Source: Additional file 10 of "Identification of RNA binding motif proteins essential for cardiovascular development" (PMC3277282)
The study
The authors identify two zebrafish orthologs of the mouse gene Rbm24, which encodes a protein with an RNA recognition motif and is expressed in the developing mouse heart. They inject antisense morpholinos against rbm24a or rbm24b into 1-2 cell embryos and examine the heart and blood vessels over the following days.

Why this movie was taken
It belongs to a set of lateral-view heart movies of uninjected, rbm24a morpholino and rbm24b morpholino embryos at 48, 72 and 96 hours post fertilization (hpf). This one shows a single live embryo injected with rbm24b morpholino (8 ng of the translation-blocking morpholino in the main experiments), at 96 hpf. It is a single-panel, greyscale transmitted-light view with the head at left; there is no fluorescent marker. The file has 15 frames; no clock, frame interval or scale bar is given.

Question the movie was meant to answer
What are the form and beating of the heart, and the state of blood circulation, in an rbm24b morpholino embryo at 96 hpf?

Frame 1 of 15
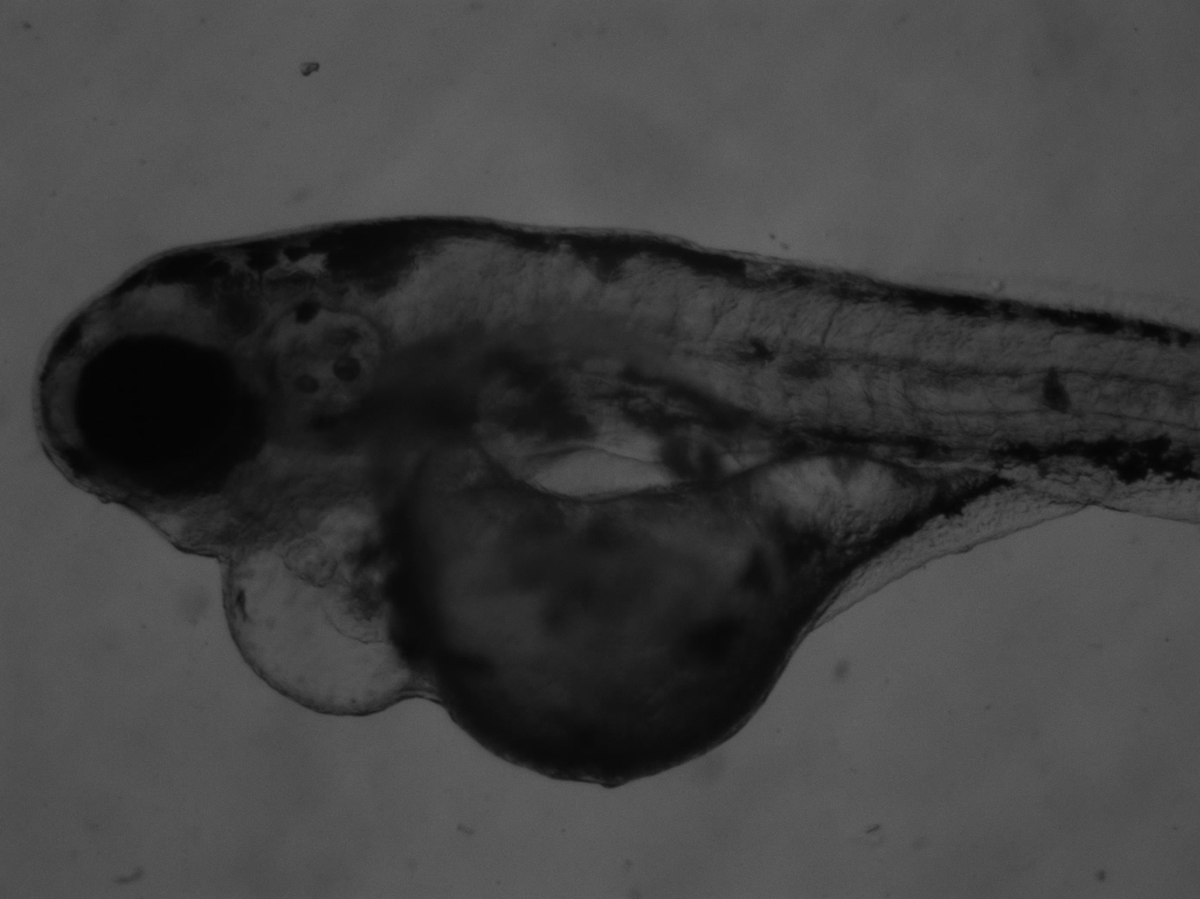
The zebrafish heart at 96 hpf should be a compact, looped pump: blood enters the thin-walled atrium from the yolk side, crosses the atrioventricular canal into a thicker ventricle tucked beneath the head, and leaves through the outflow tract to the gills and body. Each chamber relies on ordered sarcomeres in its cardiomyocytes. Rbm24b carries an RNA recognition motif, so it probably acts on transcripts after they are made; the morpholino blocks its translation, and the movie asks whether the heart still takes shape, beats and moves blood.

This embryo has developed broadly, with a pigmented eye, an ear containing two otoliths, melanophores and a patterned trunk, so the heart defect is not simply a general arrest. Its pericardial cavity, however, is swollen with fluid and bulges below the head. Inside, the heart occupies only the upper, yolk-facing part: a small rounded outline near the head, probably the ventricle, and a thin-walled one against the yolk, probably the atrium, look strung out rather than folded side by side. The yolk remains large. Such oedema commonly accompanies poor cardiac output in zebrafish larvae, but can also follow leaky vessels or failed fluid balance. One still cannot reveal beating or flow.

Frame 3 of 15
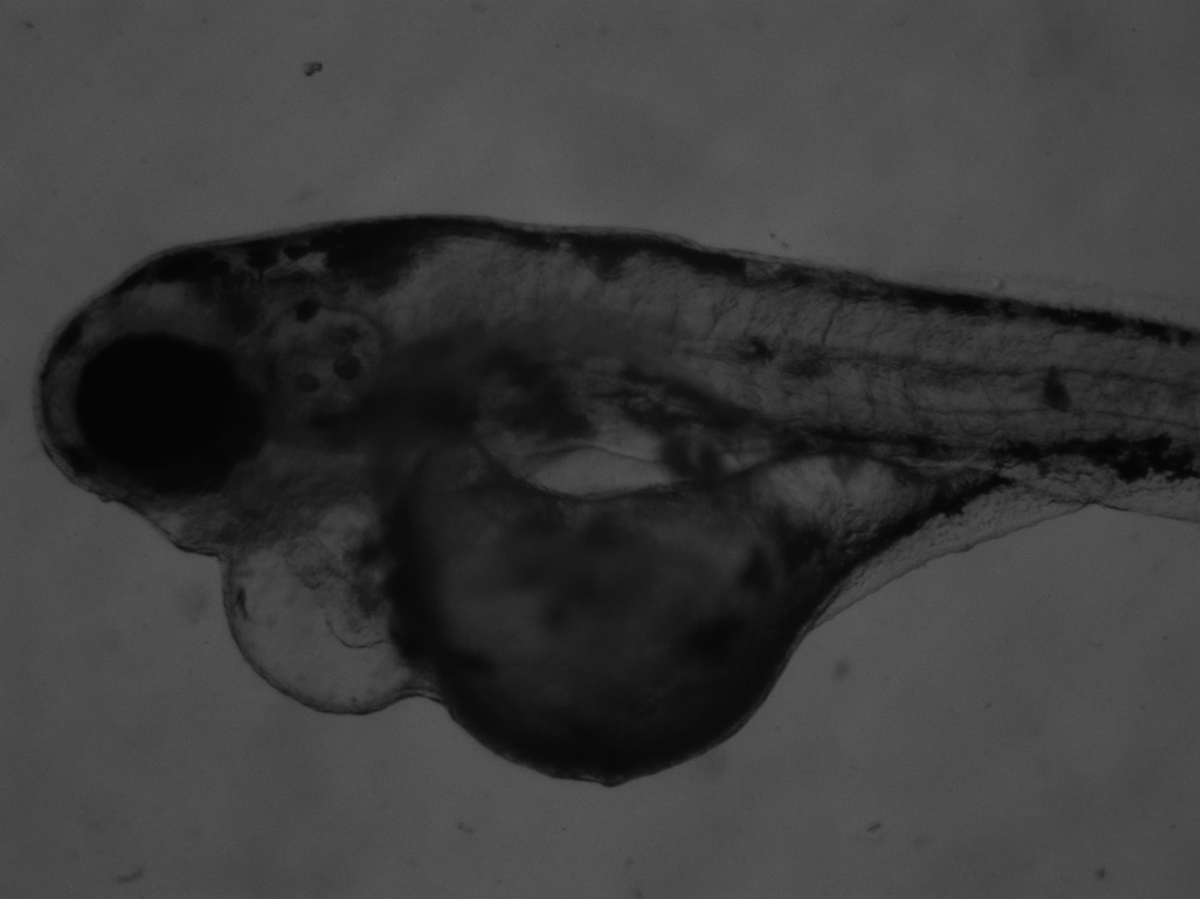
The heart is beating, so at least some of its cardiomyocytes still couple excitation to contraction with too little Rbm24b. The probable ventricle, rounded at first beneath the head, draws into a narrower, slanted shape, while the probable atrium against the yolk bulges further into the pericardial fluid and its wall becomes a clearer, rounder curve. The eye, otoliths and trunk stay in place, so the heart walls are moving by themselves. This opposite change fits ventricular emptying with atrial filling, the normal alternation when the impulse crosses the atrioventricular canal after a delay, though three frames cannot confirm the sequence.

The excursions look small and the chambers remain strung out, so each stroke probably moves little fluid; weak sarcomeres or poor filling could both explain that. The pericardial swelling is unchanged, as expected for fluid accumulated over a much longer time. I cannot follow blood cells through the heart or trunk, so wall motion here does not establish circulation, and the unknown frame interval rules out a heart rate.

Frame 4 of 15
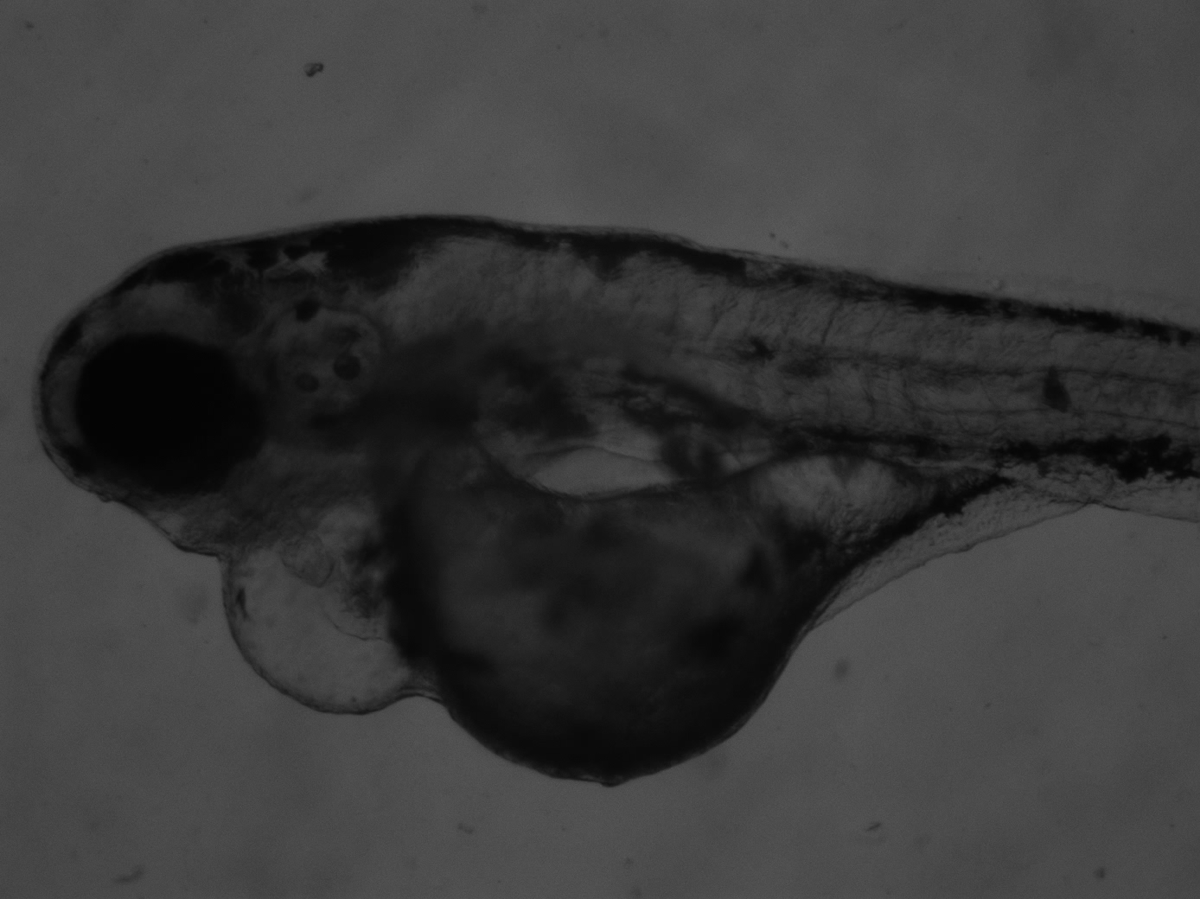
The two chambers have swapped phase, as expected if the atrium is now emptying while the ventricle relaxes and fills. The probable ventricle, narrow and slanted one frame ago, has regained a rounded, clearly bounded outline, while the probable atrium's free wall has drawn back slightly toward the yolk and become fainter, though a small focus shift could contribute to the fading. This reversal strengthens the earlier reading of alternating contraction: cardiomyocytes in both chambers probably still shorten and relax, with conduction across the atrioventricular canal at least partly preserved.

The ventricle's recovery shows that its wall is not locked in contraction, but it refills to only a small size beside the large fluid space. Poor filling or stunted growth could both explain that. Granular dark material between the atrium and yolk stays largely in place; it could be pooled blood or pigment. No blood cells can be traced between chambers, so effective pumping remains unproven.

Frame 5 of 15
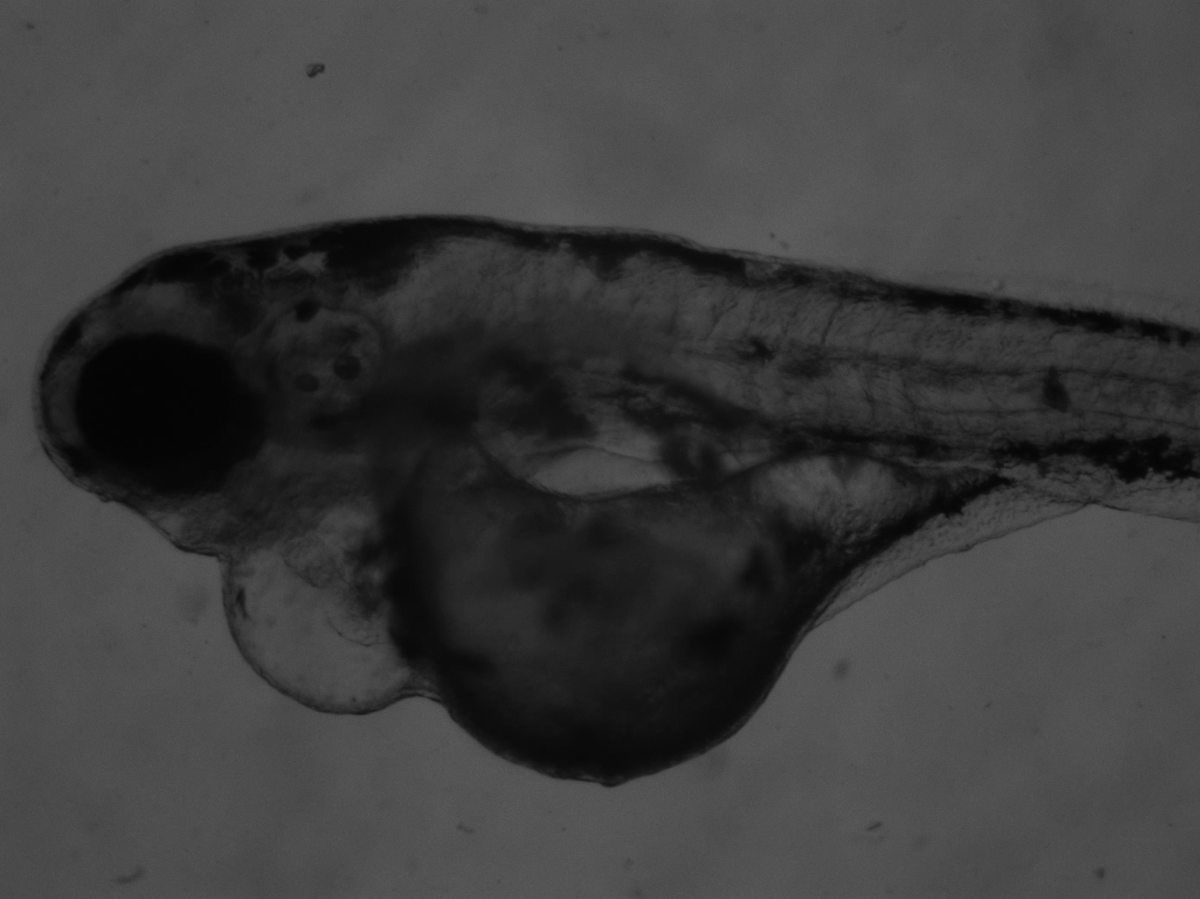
The atrium is filling again, and the ventricle is probably starting to contract. Since the previous frame the atrial free wall has moved out into the pericardial fluid along its whole visible length, by roughly half of its full excursion so far, and has become more curved. Over the same step the ventricle's rounded, crisp far end blurs and loses its outline at the atrioventricular junction, without yet reaching the slanted shape seen two frames ago. This resembles the start of the previous contraction, so it supports alternating chamber activity. The blurred edge could also mean that the ventricular wall is moving during the exposure or rotating out of focus.

The dark core between atrium and yolk stays put while finer specks beside it shift with the atrial wall. A pigment cell on the yolk with granules or a few blood cells tugged by the beat would explain both. The local shift is not evidence of blood advancing through the heart, and no blood cells can be followed in the trunk.

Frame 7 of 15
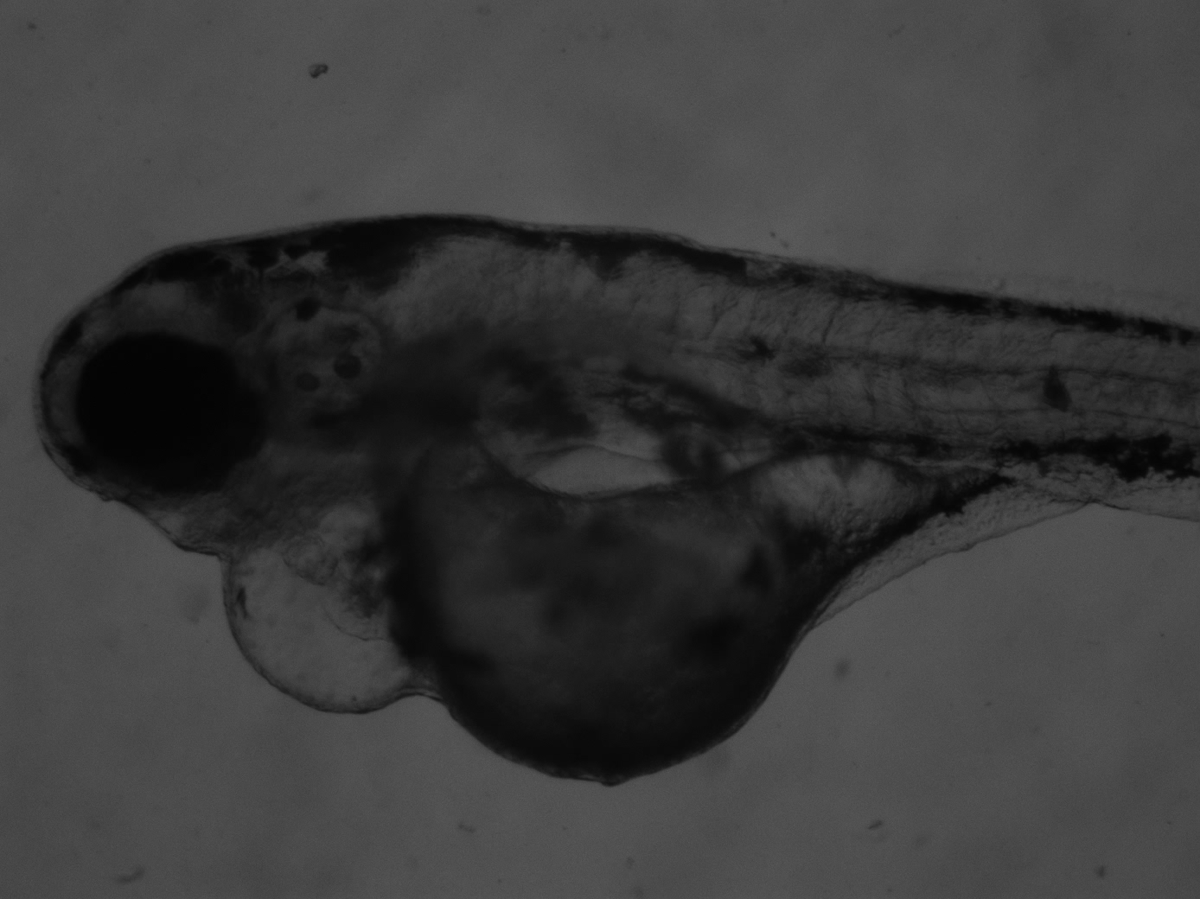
The heart completes another contraction and relaxation, so the beating is repeated rather than a single twitch. From a partly filled state, the atrium swells to its fullest, its free wall becoming a sharper, rounder curve in the pericardial fluid, while the end of the probable ventricle nearest the atrium tapers into the slanted shape. The atrial wall then draws back toward the yolk, flattens and fades, and the ventricle regains a rounded end. This repeats the opposite-phase change seen in the first beat and gives coordinated conduction between the chambers more support. The slanted ventricle recurs three frames after its first appearance, but sparse sampling could skip beats, so a rhythm cannot be calculated.

The stroke remains small: the ventricle's far end changes shape while its body hardly changes width, so ejection itself is inferred, not seen. The dark material near the inflow shifts with the chambers but shows no net advance toward the ventricle, and I can follow no blood cells in the trunk. Contractility therefore persists with reduced Rbm24b, while effective circulation remains undemonstrated.

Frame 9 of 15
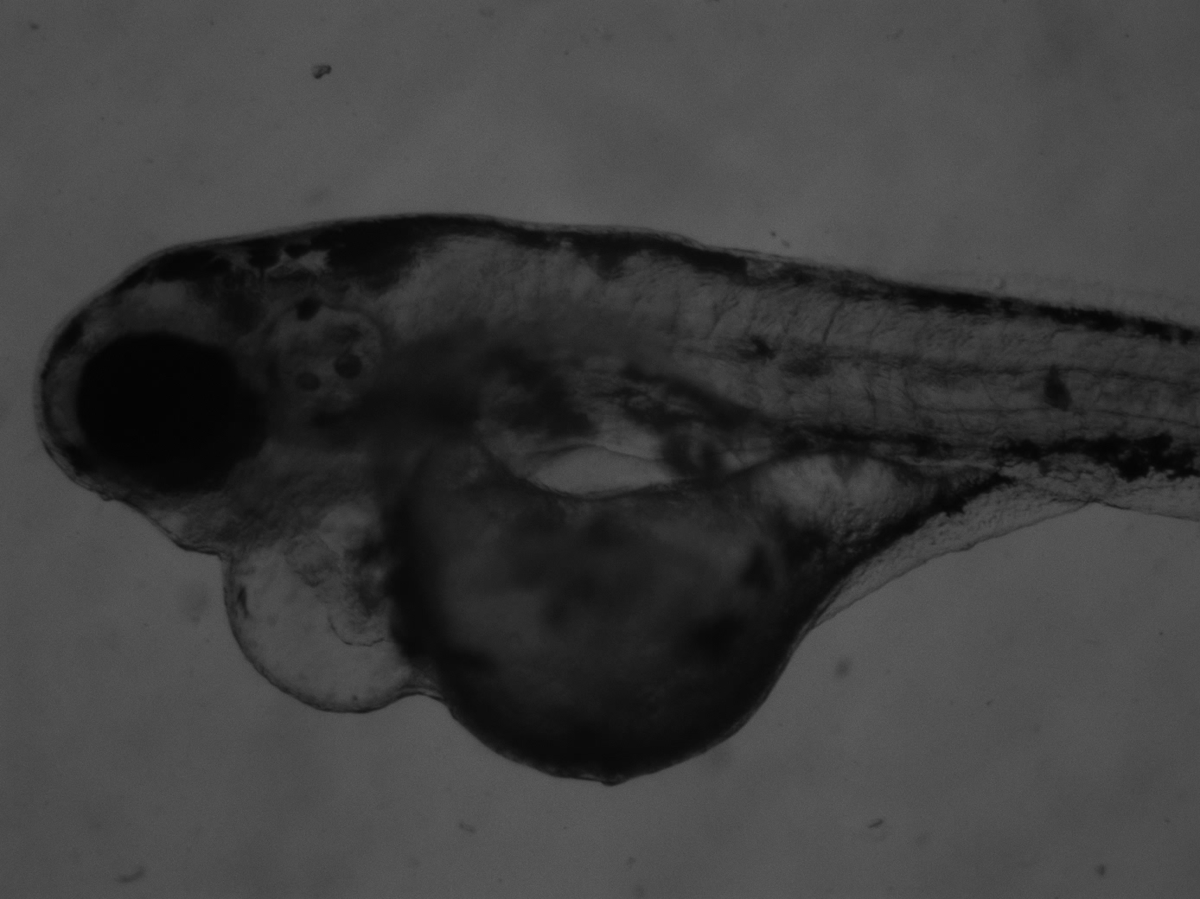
The heart reaches a third visible contraction, and its chambers pass through the same states in the same order, so coordinated beating persists with reduced Rbm24b. The probable ventricle begins rounded, blurs at the end facing the atrium, then tapers into the slanted shape. Meanwhile the atrial free wall moves outward in steps and ends as a sharp, round curve, as expected if the atrium fills while the ventricle contracts. The intermediate state again comes just before the slanted one, so it is probably a regular phase, early ventricular contraction with the atrium part-filled.

Slanted states now fall every third frame, which fits a regular pacemaker and repeatable conduction between chambers, although sparse sampling could hide extra beats and still gives no rate.

The excursions remain small beside the unchanged oedema. The dark material near the inflow shifts with the atrium but shows no sustained advance, so it is probably tugged by the beat. No blood cells can be followed in the trunk: rhythm is evident, effective output is not.

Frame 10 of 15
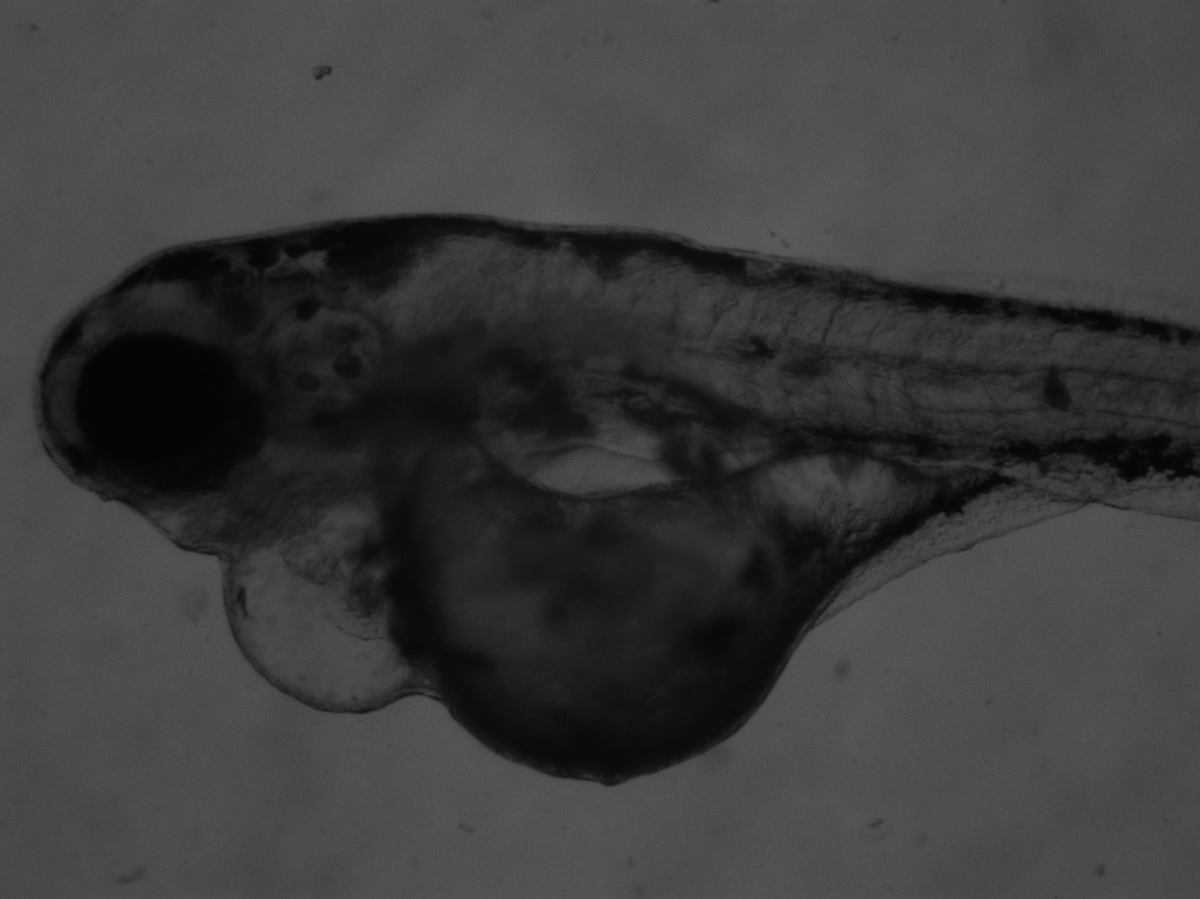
The ventricle relaxes and refills after its third visible contraction, so its cardiomyocytes still release tension between beats, which requires them to clear calcium from around their sarcomeres. The narrow, slanted ventricle widens back to a rounded, better-bounded outline, while the atrial free wall becomes fainter and draws back slightly toward the yolk. As in the two earlier recoveries, this fits the atrium emptying as the ventricle fills, and the relaxed state again comes one frame after the narrow one. The repeat strengthens the case for coordinated beating, though sparse sampling still hides the speed of relaxation.

The dark material near the inflow bunches a little closer to the ventricle. Atrial squeezing may displace pooled blood, or the moving wall may simply tug pigment; one shift cannot separate them. The refilled ventricle is still small within the unchanged pericardial oedema, and no blood cells can be followed into it or along the trunk.

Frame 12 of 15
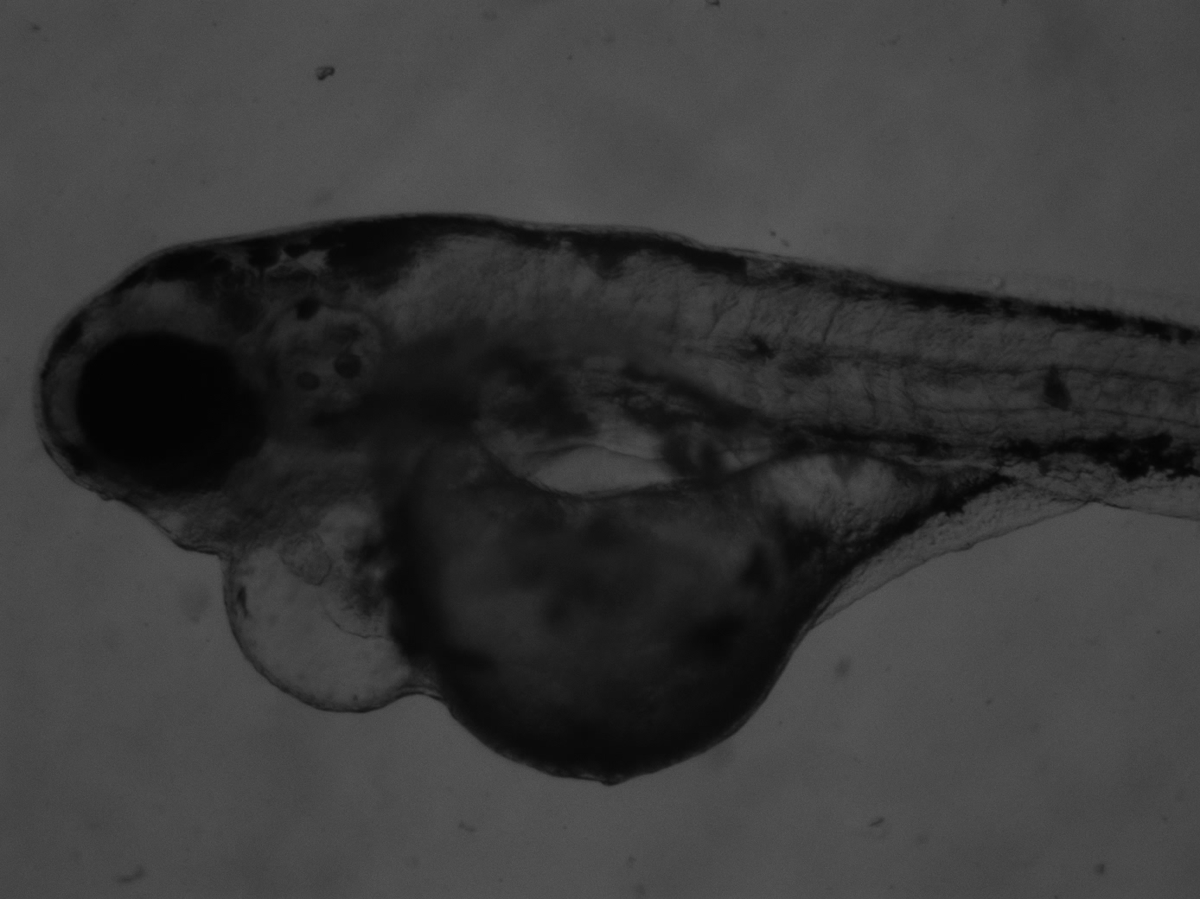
The heart breaks the three-frame pattern: the slanted ventricle expected now is absent, and the atrium is instead at its emptiest. Between these frames the atrium first fills part-way and the ventricle's far end blurs, the usual lead-in to contraction. Then the atrial free wall sits closer to the yolk than in almost any earlier frame, and the ventricle is rounded with a crisp end at the atrioventricular junction, much as it was in frame 4. This fits atrial emptying into a filled ventricle. The ventricular contraction probably fell between exposures, although a beat-to-beat change in timing, or a small irregularity in the sampling, could also shift the phase.

The filled ventricle is no darker than the contracted one was, to within a few per cent. Concentrated red cells should darken it as it fills, so it probably carries few of them, through weak filling, pooling elsewhere or a shortage of blood. The dark core near the inflow stays in place, favouring pigment or stagnant blood over forward flow. The oedema is unchanged, and I can follow no blood cells in the trunk.

